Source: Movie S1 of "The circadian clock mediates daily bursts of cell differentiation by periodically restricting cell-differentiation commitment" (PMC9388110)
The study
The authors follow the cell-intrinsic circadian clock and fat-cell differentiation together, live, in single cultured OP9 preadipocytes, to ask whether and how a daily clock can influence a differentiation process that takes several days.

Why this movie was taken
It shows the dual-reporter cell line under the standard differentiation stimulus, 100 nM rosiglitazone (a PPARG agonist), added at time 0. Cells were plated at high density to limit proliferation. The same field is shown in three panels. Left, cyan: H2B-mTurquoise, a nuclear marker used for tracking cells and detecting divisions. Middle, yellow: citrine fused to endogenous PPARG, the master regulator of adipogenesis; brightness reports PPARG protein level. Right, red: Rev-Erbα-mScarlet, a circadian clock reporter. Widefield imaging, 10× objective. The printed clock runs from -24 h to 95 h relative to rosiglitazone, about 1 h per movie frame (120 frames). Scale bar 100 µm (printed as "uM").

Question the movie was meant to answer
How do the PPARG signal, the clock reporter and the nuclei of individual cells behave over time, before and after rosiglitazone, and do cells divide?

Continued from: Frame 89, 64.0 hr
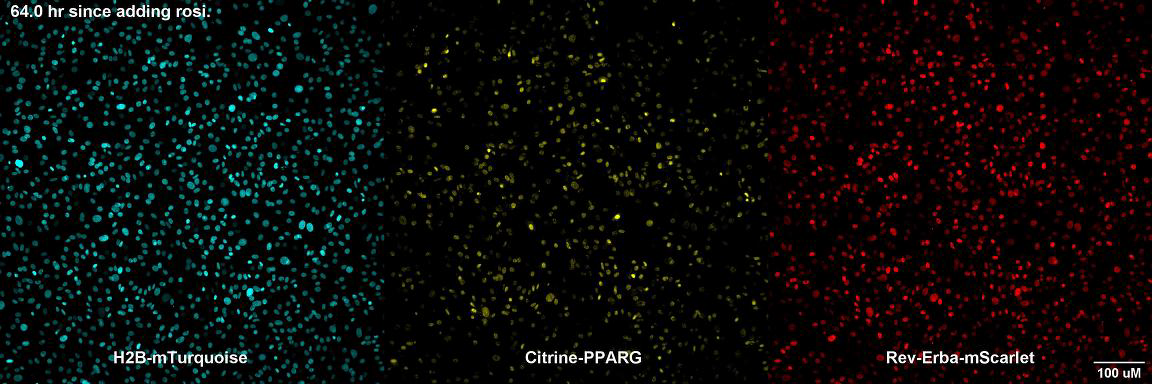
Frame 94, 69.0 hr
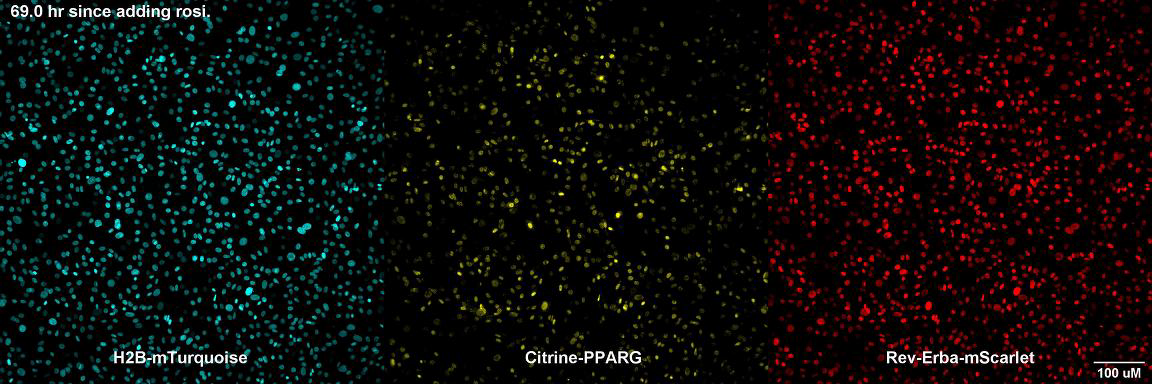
The preadipocyte clocks climb toward a third crest on rosiglitazone. Rev-Erbα rises through 64–68 h as dim nuclei, large ones included, fill in between the early risers, and it gains little more by 69 h, while H2B stays roughly steady. This high comes about a day after the one near 45–48 h, so a population rhythm survives even as PPARG accumulates. CLOCK–BMAL1 drive probably dominates the rise; direct induction of Rev-Erbα by PPARG could add to it, but the population signal does not separate the two.

Citrine-PPARG gains about a fifth over these 5 h, and roughly six nuclei in ten are now distinct. The number of bright nuclei rises most in the middle of the layer, more in the lower part than in the upper part, which changes little. Accumulation again runs fastest in cells whose own Rev-Erbα is rising, at nearly 4% per hour relative to H2B, against about 1% in cells whose Rev-Erbα is falling. The bright nucleus right of centre persists, strengthening the case for a high-PPARG cell. Individual spots still come and go, so some were probably transient or dying cells. The feedback loop looks uneven between cells, and irreversible commitment is unproven. No division can be confirmed.

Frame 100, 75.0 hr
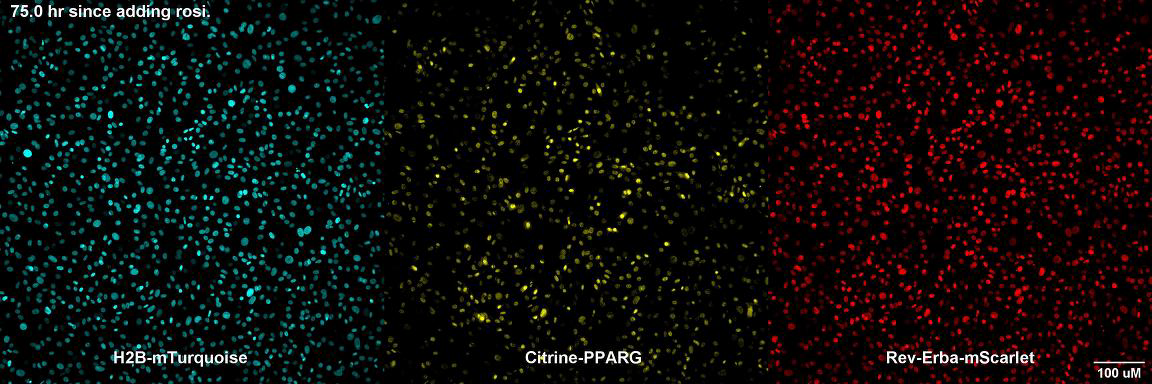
The preadipocyte clocks hold a broad third crest on rosiglitazone and only begin to leave it, while PPARG accumulation becomes stronger. Rev-Erbα stays high in most nuclei through about 73 h; by 75 h some large, previously bright nuclei have eased, but many smaller ones remain bright. At the two earlier crests, the layer had clearly dimmed by about 26 h and 50–52 h, so this decline looks later or shallower. Cells drifting out of phase would flatten the population fall, and PPARG-driven Rev-Erbα expression, known from other adipocyte studies, could also sustain it; these frames cannot separate the two.

Citrine-PPARG gains mostly from 73 to 75 h, with more distinctly bright nuclei in the middle and lower-left parts of the layer, while H2B stays roughly steady. The bright nucleus right of centre persists again, and more cells probably now have strengthening PPARG feedback. Many remain low, so the response is still uneven, and irreversible commitment is unproven. No division can be confirmed.

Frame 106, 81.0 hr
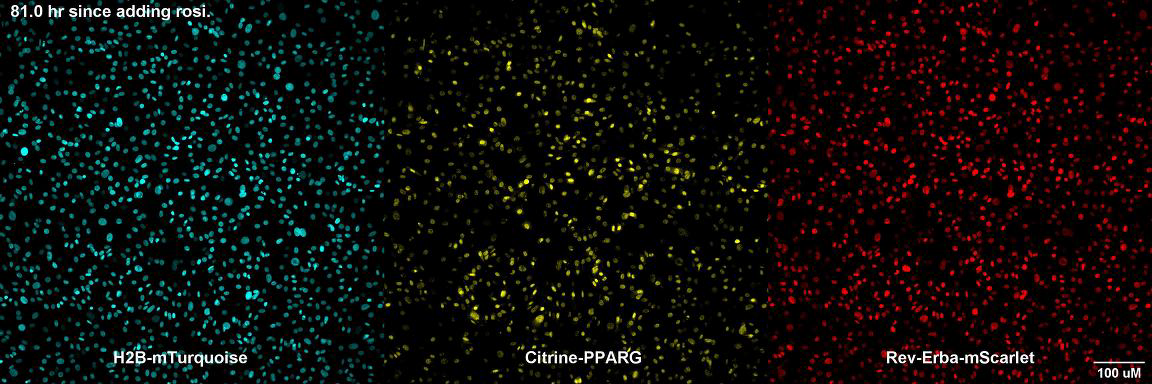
The preadipocyte clocks move through a slow, shallow falling phase, and how far each cell falls depends on its PPARG. The average Rev-Erbα eases by only about a tenth from 75 to 81 h; H2B does not fall, and most nuclei stay bright. One day earlier, near 57 h, the layer was close to its trough. The dim nuclei are mostly those with little PPARG: they still swing down, as PER and CRY repression would predict, whereas PPARG-rich nuclei stay bright throughout. Cells have also drifted out of phase. Both therefore flatten the average, and PPARG-induced Rev-Erbα would explain the first, although brightness in the two reporters could be linked in other ways, for example through nuclear compaction.

Citrine-PPARG keeps building in many cells, most clearly across the middle and lower-left parts of the layer, but not because their clocks are falling. Cells whose own Rev-Erbα declines in this interval are almost flat in PPARG, while those whose Rev-Erbα is rising gain about 3% per hour relative to H2B. The layer's steady rise thus mixes cells that are paused with cells that are accumulating. About three nuclei in ten remain low, and no division can be confirmed.

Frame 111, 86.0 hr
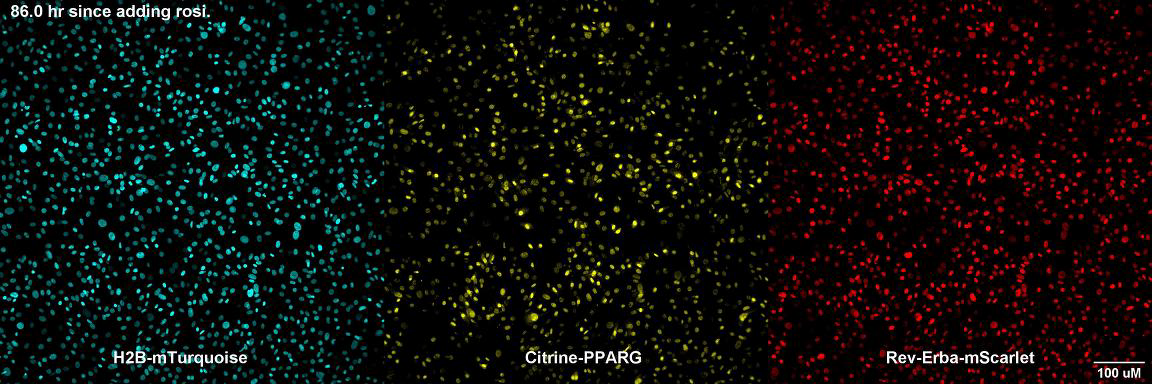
The preadipocyte clocks settle into a shallow trough instead of emptying of Rev-Erbα, while PPARG goes on rising. Average Rev-Erbα eases slightly to about 83 h, then recovers a little by 85–86 h; H2B shows no matching dip. The low falls about a day after the one near 58–59 h, so a damped fall now looks likelier than a late one. It hides two kinds of cell. The quarter with least PPARG is close to a real trough, whereas the quarter with most PPARG holds about four times as much Rev-Erbα. Nuclear size does not divide them: large and small nuclei have about the same Rev-Erbα. Some cells probably have PER and CRY repression while others already re-express the reporter, and PPARG-induced Rev-Erbα may raise the floor in the rest.

Citrine-PPARG gains about a sixth over these 5 h across many nuclei, far more than H2B, and nearly half of all nuclei are now strongly positive. The gain is again concentrated in cells whose own Rev-Erbα is rising. It fits feedback that is still strengthening, although continued rosiglitazone could drive it too, so irreversibility remains untested. About a quarter of nuclei remain low, and no division can be confirmed.

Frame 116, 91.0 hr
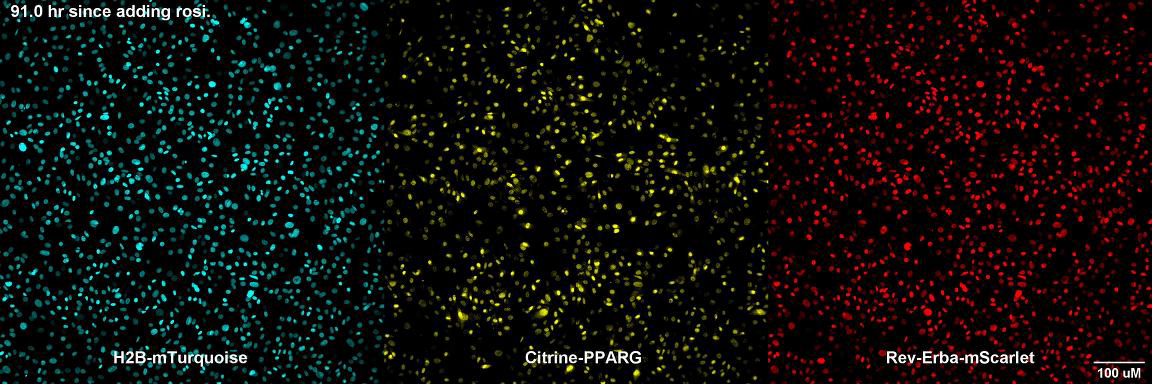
The preadipocyte clocks turn upward again from their shallow trough, while PPARG keeps accumulating. Average Rev-Erbα changes little at first, then gains modestly by 90–91 h as some dim nuclei between the early risers fill in and several large nuclei become brighter; H2B gains only slightly. The recovery follows the one at 61–64 h by a little over a day, but it starts from a higher floor and is far less steep. Renewed CLOCK–BMAL1 drive probably contributes, most visibly in nuclei with little PPARG, which still have a low floor to climb from. Phase drift and PPARG-induced Rev-Erbα could both explain the reduced swing of the average.

Citrine-PPARG rises by about an eighth in 5 h, in nuclei across the middle and lower-left parts of the layer, including large ones that persist throughout. It therefore neither falls at the trough nor levels off at the upturn, as expected if feedback is still amplifying it, although rosiglitazone is presumably present and commitment remains untested. About a quarter of nuclei stay low beside strongly positive neighbours, and no division can be confirmed.

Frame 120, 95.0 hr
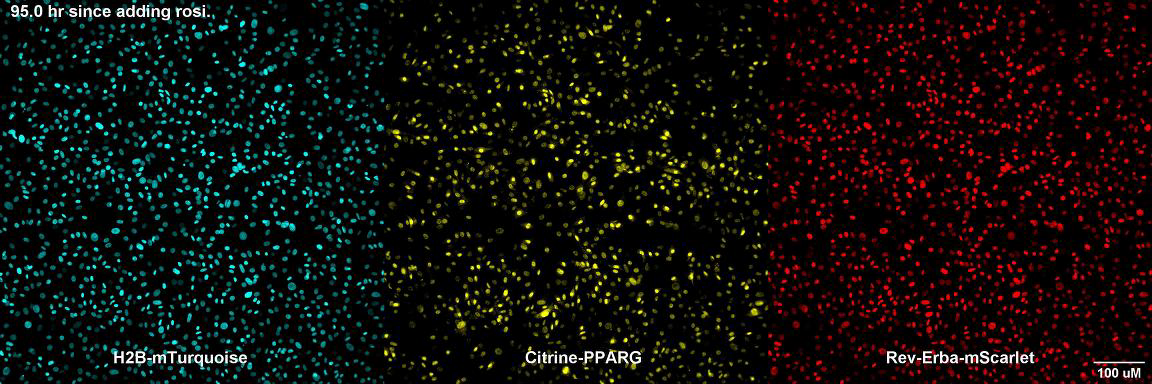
The preadipocyte clocks climb toward a fourth, blunted crest on rosiglitazone. Rev-Erbα gains a little to about 93–94 h, as some dim nuclei, including a large isolated one, fill in between the early risers, then changes little to 95 h while H2B stays nearly steady. This high comes about a day after the one at 69–73 h, so rhythmicity persists, but the rise from the trough is much smaller than in earlier cycles. Following single nuclei over the last day shows two reasons: they peak at scattered times, and PPARG-rich nuclei no longer empty of Rev-Erbα, while PPARG-poor ones still cycle deeply at a lower level.

Citrine-PPARG rises by another tenth and is now clear in nearly eight nuclei in ten, beside a minority that remains low. Over four days the average has risen in steps rather than evenly: it was nearly flat from about 49 to 57 h, as Rev-Erbα fell, and resumed with the next upswing. Later the steps blur in the average, but cells whose own Rev-Erbα is rising still gain more than those whose Rev-Erbα is falling. This fits clock-dependent feedback engaging cell by cell; causation needs clock perturbation, and irreversibility needs drug withdrawal. No division can be confirmed in this interval.

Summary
OP9 preadipocytes carry a self-sustained circadian clock and a PPARG switch that, from other work, strengthens itself through C/EBPα and C/EBPβ (PMC4959269). Here the clocks began largely in step. Rev-Erbα bottomed near -15 h, peaked near -3 h and was already easing when rosiglitazone arrived at 0 h. The rhythm continued on the drug, with troughs near 10–11, 35, 58–59 and 83 h, and crests near 23, 47–48, 72–73 and about 95 h. The period was about 25 h, and CLOCK–BMAL1 drive alternating with PER/CRY repression probably explains it. From the third trough on the swings became shallower.

PPARG stayed near background until about 16 h, then rose in steps: distinct in about one nucleus in ten by 24 h, four in ten by 47 h, nearly flat from 49 to 57 h as Rev-Erbα fell, then rising again to nearly eight in ten by 95 h, beside a low minority. It did not fall with Rev-Erbα, but gained mainly while Rev-Erbα was rising. Sustained commitment without the drug was not tested.

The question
The movie answers much of it. Rev-Erbα cycles before and after rosiglitazone, and PPARG rises over days with a clear daily pause in the second cycle. In single nuclei, PPARG relative to H2B grows by about 3–7% per hour when that cell's Rev-Erbα is rising, and by roughly 0–1% when it is falling (for example at 41–47, 57–63 and 75–81 h). The clock and accumulation are therefore linked in phase. Cause is not shown: shared imaging fluctuations could inflate the link, and the 49 h pause follows a brief disturbance at 48 h. Clock perturbation would test it. Cells do divide: more than two dozen condense and separate into two daughters between -23 and 14 h, some after the drug. None was confirmed later, though hourly frames and increasingly compact nuclei could hide a few. PPARG-driven p21 (PMC8198760) or crowding could explain the stop.

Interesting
1. The damping has two parts. Single-cell phases scatter over the last day, and the Rev-Erbα floor rises. PPARG-poor nuclei still cycle deeply at 69–95 h, whereas PPARG-rich ones never empty. I am fairly sure of this association. Rev-Erbα is a reported PPARG target (cited in PMC4462032), but nuclear compaction or optical crosstalk could add to it. A PPARG antagonist and an unrelated red nuclear marker would separate these.

2. High- and low-PPARG cells sit side by side at 95 h despite sharing the drug. Starting PPARG level, clock phase at drug addition or reporter expression could set the difference. The heterogeneity is clear; its origin is unknown. Tracing cells back to 0 h, then withdrawing the drug, would test for predictors and lasting commitment.

3. In the companion movie, the sister line's C/EBPα rises steadily through 49–55 h, with no comparable pause in its population average. PPARG may turn over faster, so that a daily change in production shows sooner, while a longer-lived C/EBPα smooths it. My confidence is low, because these are different cultures. Measuring both half-lives and both reporters in one cell would test it.

